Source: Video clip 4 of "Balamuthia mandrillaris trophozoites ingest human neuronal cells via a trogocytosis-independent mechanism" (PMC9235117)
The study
The authors coculture trophozoites (the vegetative stage) of a clinical isolate of this brain-infecting amoeba with a 2D culture of human neuroblastoma SH-SY5Y cells, and use confocal and holotomographic microscopy to study how the amoebae interact with the human cells.

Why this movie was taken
Fixed cells and still views cannot show movement, so living cocultures were filmed by holotomography. No drug treatment is mentioned. Contrast comes from refractive index (RI), apparently without fluorescent dye, and colours are pseudocolours assigned by RI. The paper assigns cyan to human cell cytoplasm, blue-gray to trophozoite cytoplasm, and red to material with the RI of lipid droplets; RIs of the two cell types are similar, so colour alone may not identify a cell. A text card (60X objective) opens the file; then a single 3D rendering in a gridded box. Axis ticks run about -20 to 20, probably µm (unit not stated). The text mentions 6 s of imaging; frame interval not given. Many frames are repeats.

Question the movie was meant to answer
How do the trophozoite and the human cell behave, in three dimensions, while they are together?

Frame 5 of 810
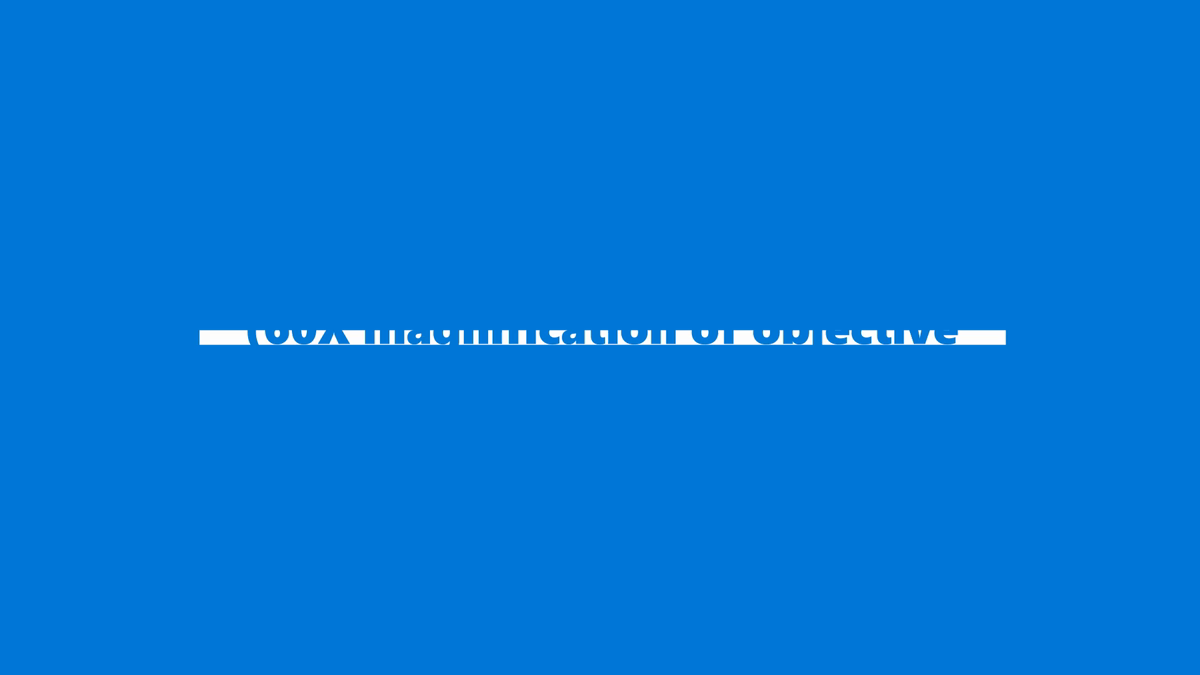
Balamuthia mandrillaris is a free-living amoeba that can invade the human brain. Its trophozoite, the feeding and crawling stage, moves by pseudopodia, probably driven by actin as in other amoebae, and in other cultures it attaches to host tissue before invading it: to brain endothelial cells, which it also kills [PMC3360340], and to clusters of neuroblastoma cells, where some of its cytoplasm pushes in while the rest stays free in the medium [PMC9312303]. Proteases and ingestion of host material have both been proposed to contribute to damage. Its partner here, the SH-SY5Y neuroblastoma cell, is a neuron-like tumour cell that spreads on the substrate through its own actin cortex and adhesions, and it has no professional means of killing an amoeba.

The coculture asks what each living cell does when they meet: whether the trophozoite probes, grips, deforms or enters the human cell, and whether the human cell retracts, blebs or stays intact. Refractive index reports mainly local dry mass, so lipid droplets and dense cytoplasm should stand out without dye, but the two cytoplasms are similar enough that identity will have to rest on shape and behaviour too. The text mentions 6 s of imaging without saying whether that is real time across the whole series, so rates will be hard to give, but a full killing sequence is unlikely.

No cell is visible yet, only the card giving the 60X objective, so the starting state of both cells and their contact remains unknown.

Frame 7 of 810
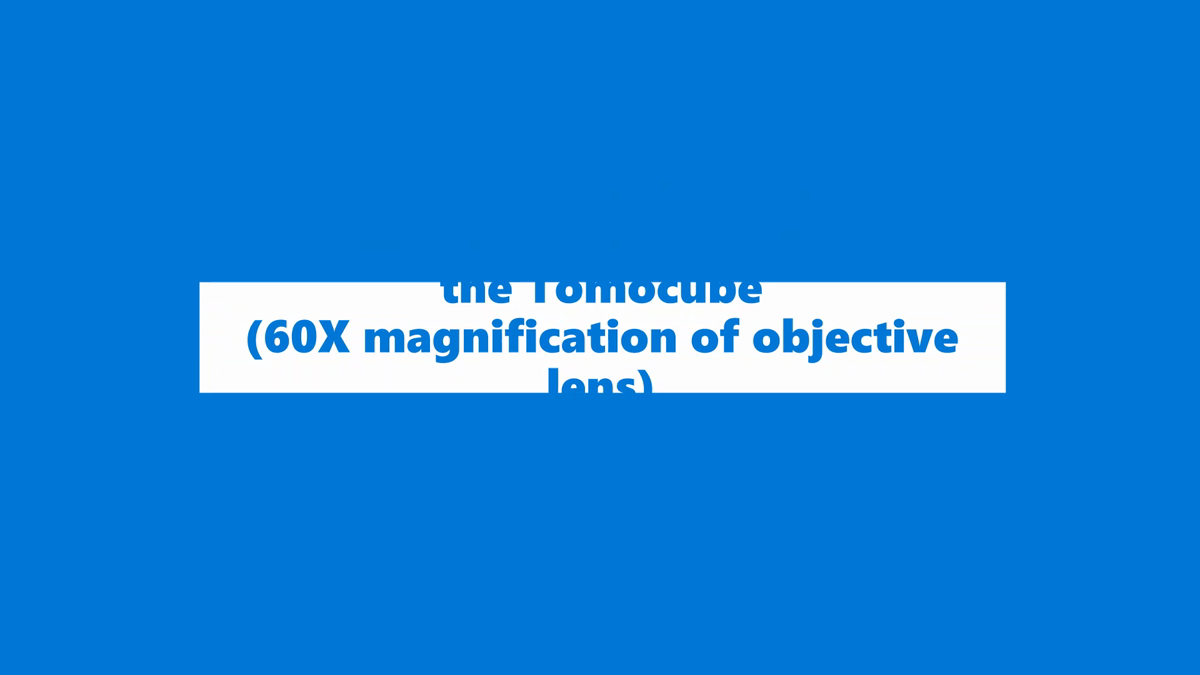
Neither the trophozoite nor the neuroblastoma cell is in view yet; only more of the title card has opened, now naming the Tomocube holotomography instrument, so this interval says nothing about what the cells did or whether they are touching.

The instrument does bear on how the cells can be read later. Holotomography reconstructs refractive index from light passing through living, unstained cells, so the amoeba's crawling and the human cell's membrane behaviour should be little disturbed by dye or strong illumination. It reports how densely material is packed, not which molecules are present: a pseudopod full of actin and a thin neuroblastoma process could look alike. Adhesion, protease release or membrane rupture would therefore have to be inferred from movement, shape and loss or transfer of dense material.

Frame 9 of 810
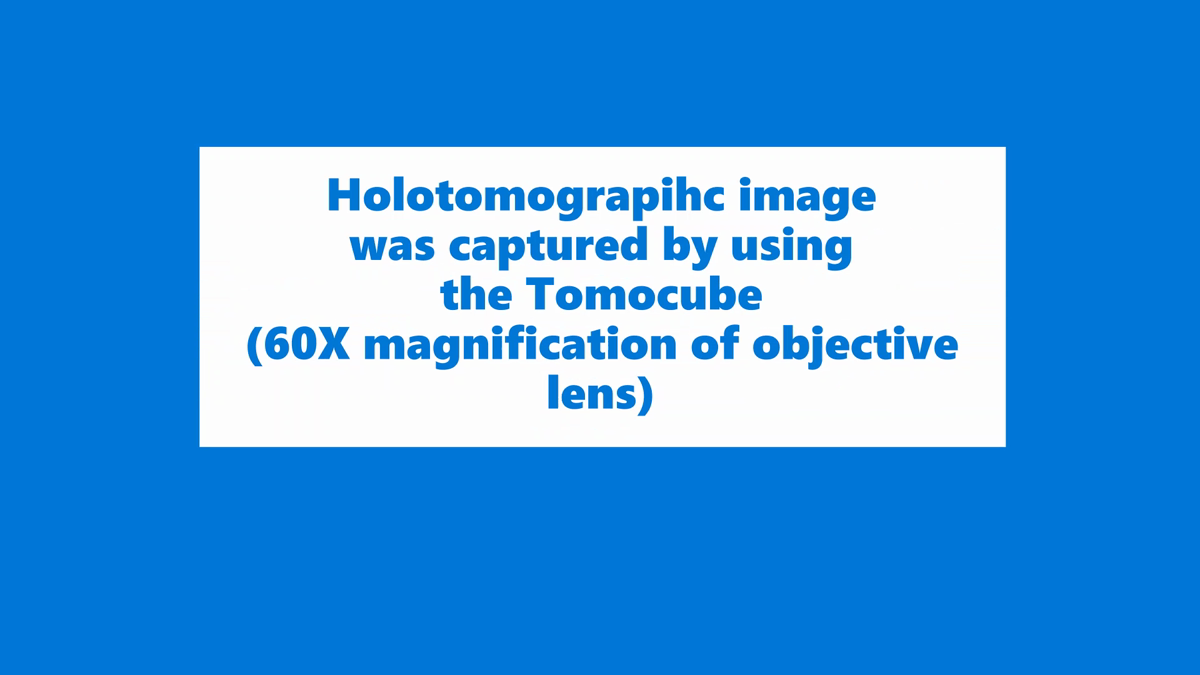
The trophozoite and the neuroblastoma cell are still out of view: the title card has only finished opening, and it confirms holotomography on the Tomocube with a 60X objective. No biological time has passed that we can read, so whether the amoeba has already attached, and what state the human cell is in, remain unknown.

The card gives no coculture time, and that will limit what the first view of the cells can mean. Damage by Balamuthia in other cell cultures builds up over hours, whereas pseudopodia can extend or retract within seconds. A rounded or thinned neuroblastoma cell at the start would therefore reflect events before filming, and could also come from division or poor adhesion rather than attack. Only changes seen during the recording, such as the amoeba pushing on or pulling the human cell's surface, can be tied to their contact here.

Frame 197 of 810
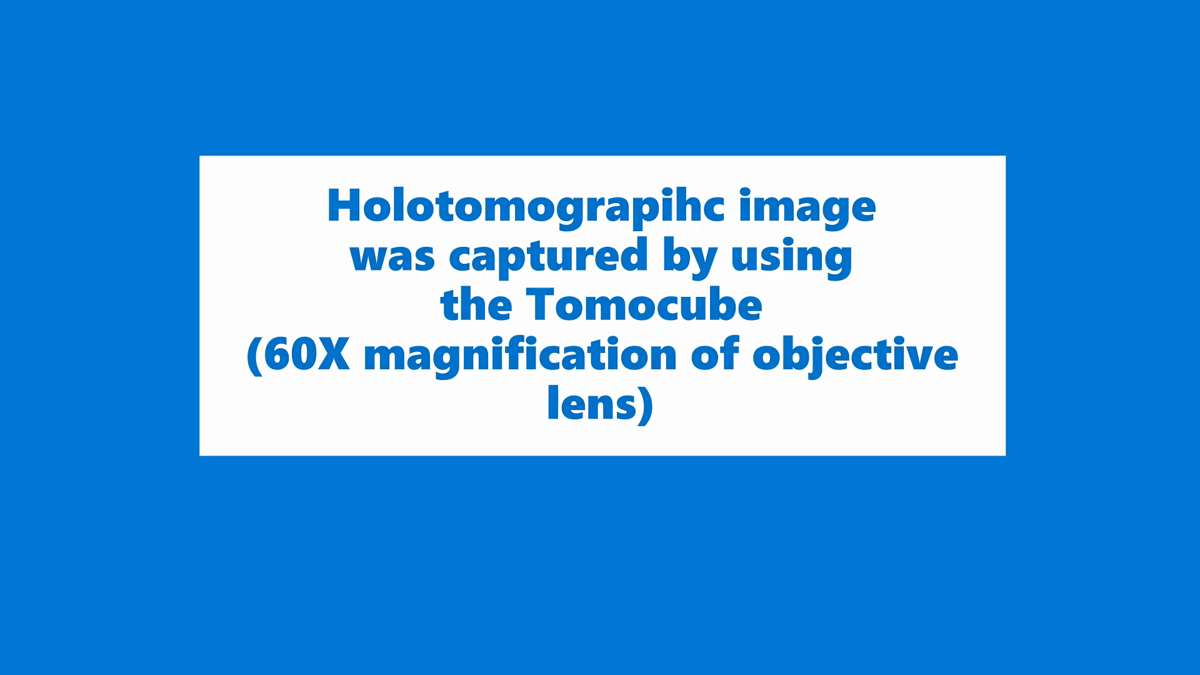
The trophozoite and the neuroblastoma cell remain out of view, since the same title card stays up throughout this interval, so nothing can be said yet about the amoeba's movement, its contact with the human cell or the human cell's condition.

The long hold does matter for rates. The card takes up about a quarter of the file, and many later frames are repeats, so frame number is not a clock for the cells. When they appear, the order and direction of a pseudopod's extension or a membrane's retraction should be readable, but not its true speed, because the real interval between images is not given and the stated 6 s may not be the time they span. A cell surface that stays still across successive frames might be a repeated image rather than a cell at rest.

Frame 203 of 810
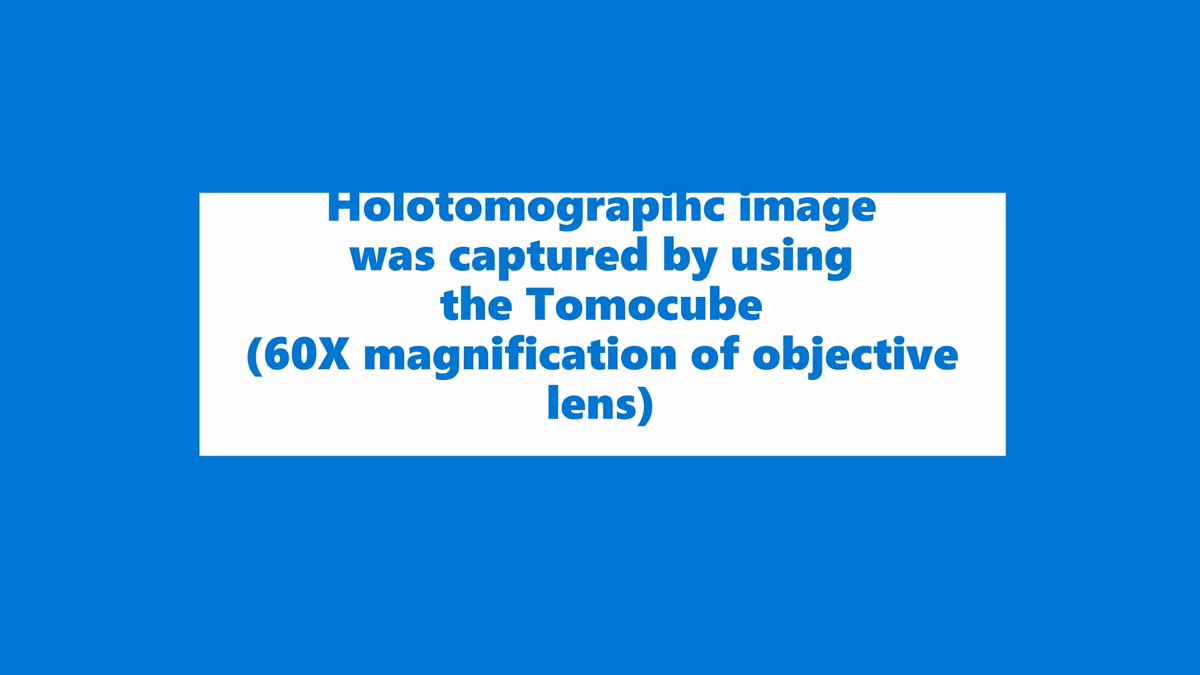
The trophozoite and the neuroblastoma cell have still not appeared; the title card has only begun to wipe away, so this interval carries no information about the amoeba's movement, its contact with the human cell or the human cell's health.

When the cells come into view, the first thing to settle is whether their surfaces truly meet. In other cultures Balamuthia attaches to host tissue before invading it [PMC11218984], but two cells at different heights can look joined from one viewing angle, so real contact should hold through depth in the 3D rendering. Even close apposition would not prove adhesion: a neuroblastoma surface that is dragged or indented as the amoeba moves would be stronger evidence that the two are mechanically coupled.

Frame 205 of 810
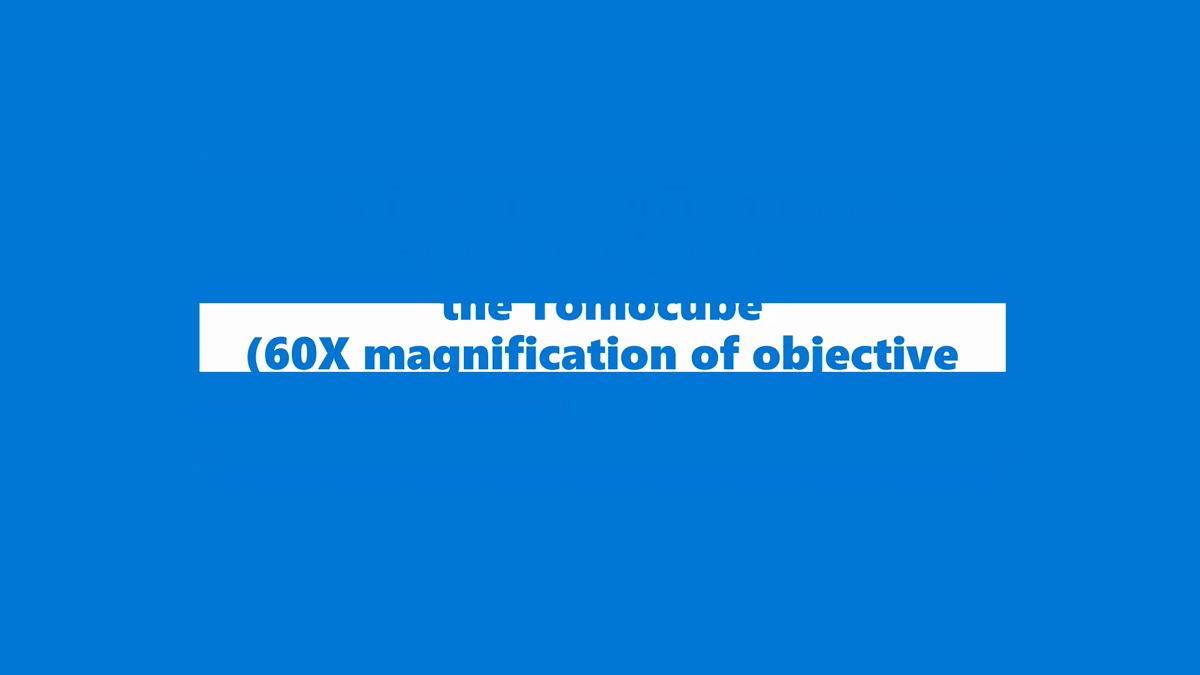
The trophozoite and the neuroblastoma cell are still hidden while the title card finishes closing, so this interval shows nothing of the amoeba's movement, the human cell's surface or any contact between them.

One more point will matter once they appear: which cell is doing the moving. An amoeba advancing by its own pseudopodia should change shape as cytoplasm flows into a leading extension and the rear draws in, whereas a neuroblastoma cell being pulled should deform mainly next to the contact. SH-SY5Y cells also have active actin and can ruffle, bleb or retract processes unaided, so movement at a shared border would not by itself show that the amoeba caused it. A shift of both cells together would more likely be drift or a turned 3D view than behaviour.

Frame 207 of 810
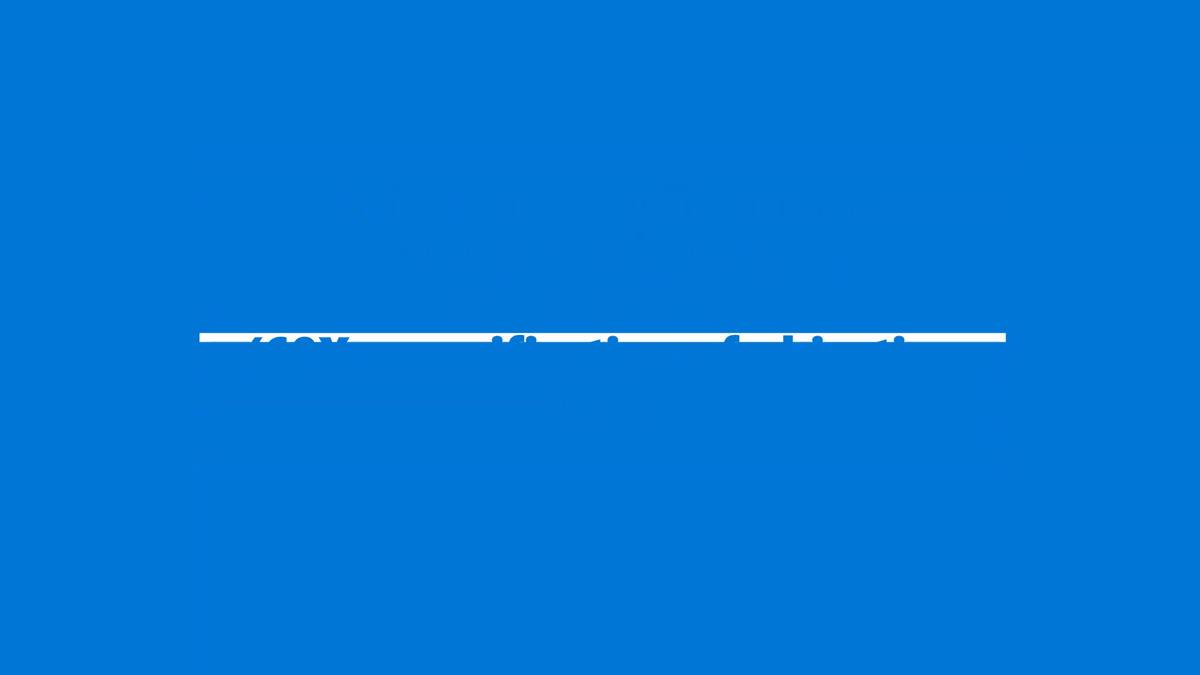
The trophozoite and the neuroblastoma cell are still not in view, because the title card has only closed to its last sliver, so this interval adds no evidence about the amoeba's movement, its contact with the human cell or the human cell's condition.

One caution for the first view concerns lipid-rich material. Both cells can hold lipid droplets: a tumour cell stores neutral lipid, often more under stress, and amoebae keep lipid stores and food vacuoles. Dense spots inside the trophozoite would therefore not by themselves show that it has eaten human material, and spots in the neuroblastoma cell would not show injury. Transfer would need a droplet to be followed across the shared border, from one cell body into the other.

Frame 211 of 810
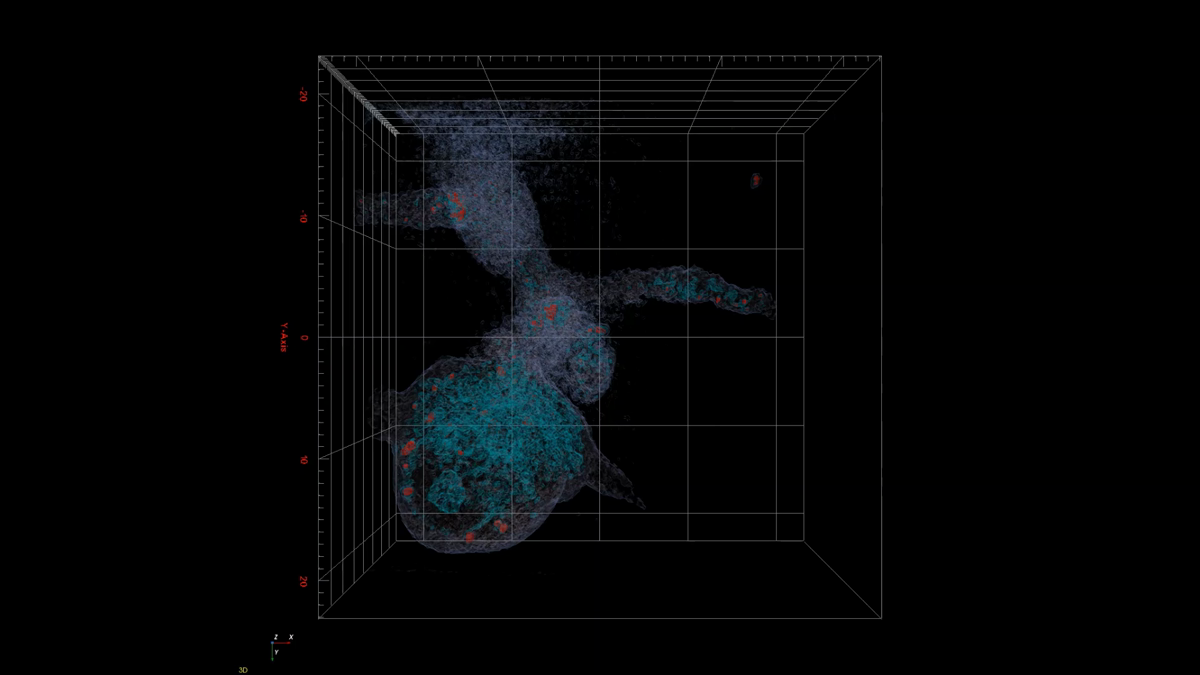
The trophozoite and the neuroblastoma cell appear to be already together when the view opens, so any attachment happened before filming. The rounded cell, roughly 19 units across at mid-depth (about 19 µm if the axes are in micrometres), is probably the neuroblastoma cell: its interior is mostly in the index range the paper gives to human cytoplasm, with droplet-range spots mainly near its edge and a short tapering process. The elongated body against it falls mostly in the trophozoite range, narrows at a waist and ends in a blunt lobe on the rounded cell, as an amoeba pressing a pseudopod onto its target would. Its outer end fades into a flat cut, probably the edge of the imaged volume, so only part of the trophozoite is in view.

The side arms are less certain. The long one carries denser material and droplets, so it could be a pseudopod or a neurite crossing the amoeba. The human cell's outline looks continuous, with no obvious breach, but overlap in this single view cannot separate adhesion from stacking in depth, and no movement can be read yet.

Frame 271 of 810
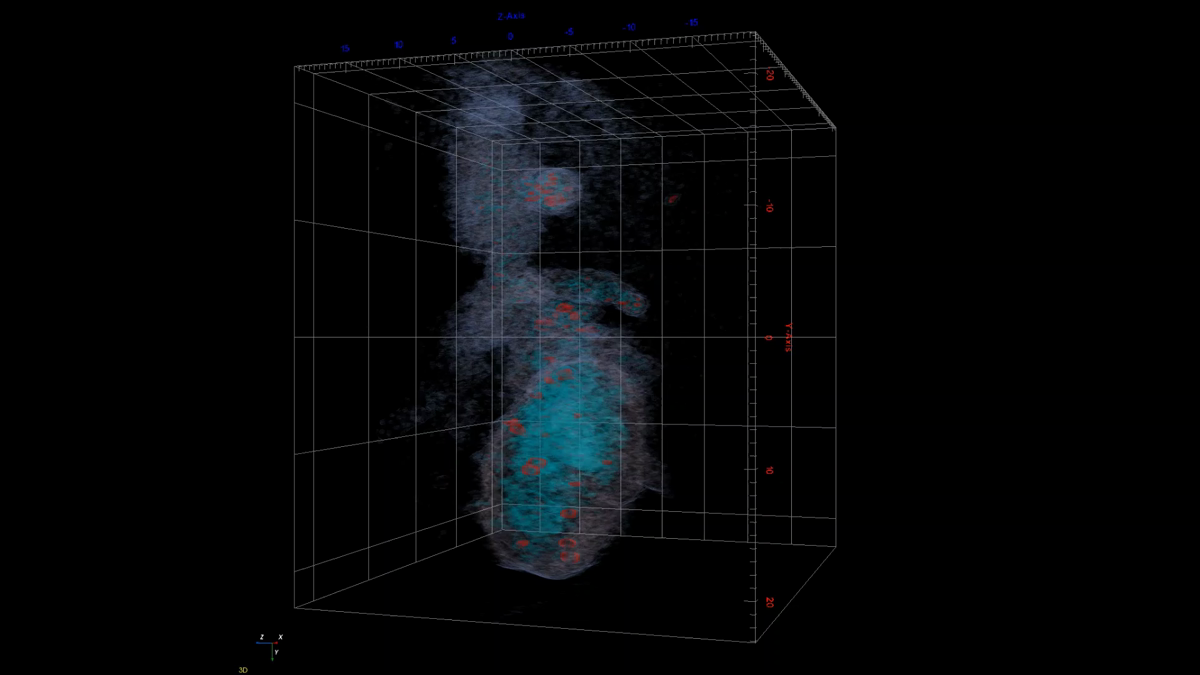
The trophozoite and the neuroblastoma cell do not visibly move or change shape here: the view swings round the same volume, and both cells turn with the box. The turn does test their contact. From the side, the pale, probable trophozoite body lies partly offset in depth from the rounded human cell, yet its lower part still meets the cell's upper shoulder with no clear gap. This favours the amoeba leaning over and against its target rather than passing well clear of it, though blur along depth could hide a thin space, and adhesion remains unproven.

The junction I read as one blunt amoebic lobe now looks layered: pale material lies to one side, and denser, droplet-bearing material nearer the human cell's depth, so part of it may be human. The long arm also lies near that level, keeping a neurite possible. The upper side arm, now nearly end-on, is a rounded process with droplets. The human cell's dense interior remains enclosed, with no obvious breach or transfer.

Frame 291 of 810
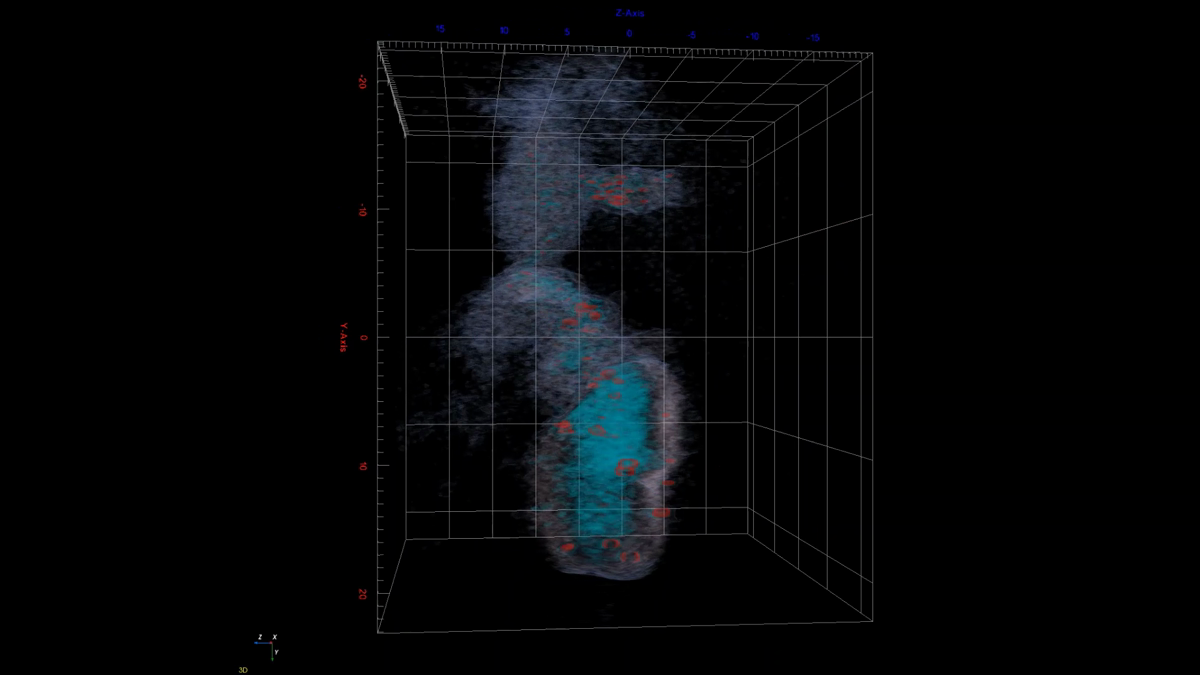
Neither cell visibly moves or reshapes; the volume is still turning, but the new side view strengthens the case for contact. A sloping bridge of pale material, carrying denser patches and droplets, runs from the probable trophozoite's waist onto the rounded cell's shoulder, still with no clear gap. The dense core has a slanted face toward that bridge, as if pressed by it, although the human cell could have had that shape already. The upper arm now projects sideways as a droplet-bearing process joined to the pale body, so it is probably a pseudopod.

A paler rim surrounds the dense core. It could be the neuroblastoma cell's own dilute peripheral cytoplasm beneath its membrane. Because it seems to merge with the bridge, though, it might instead be amoebic material spread around human material, so my identification of the whole rounded body as the human cell is less secure. Enclosure in a still volume cannot show ingestion happening, and no dense material visibly crosses the bridge.

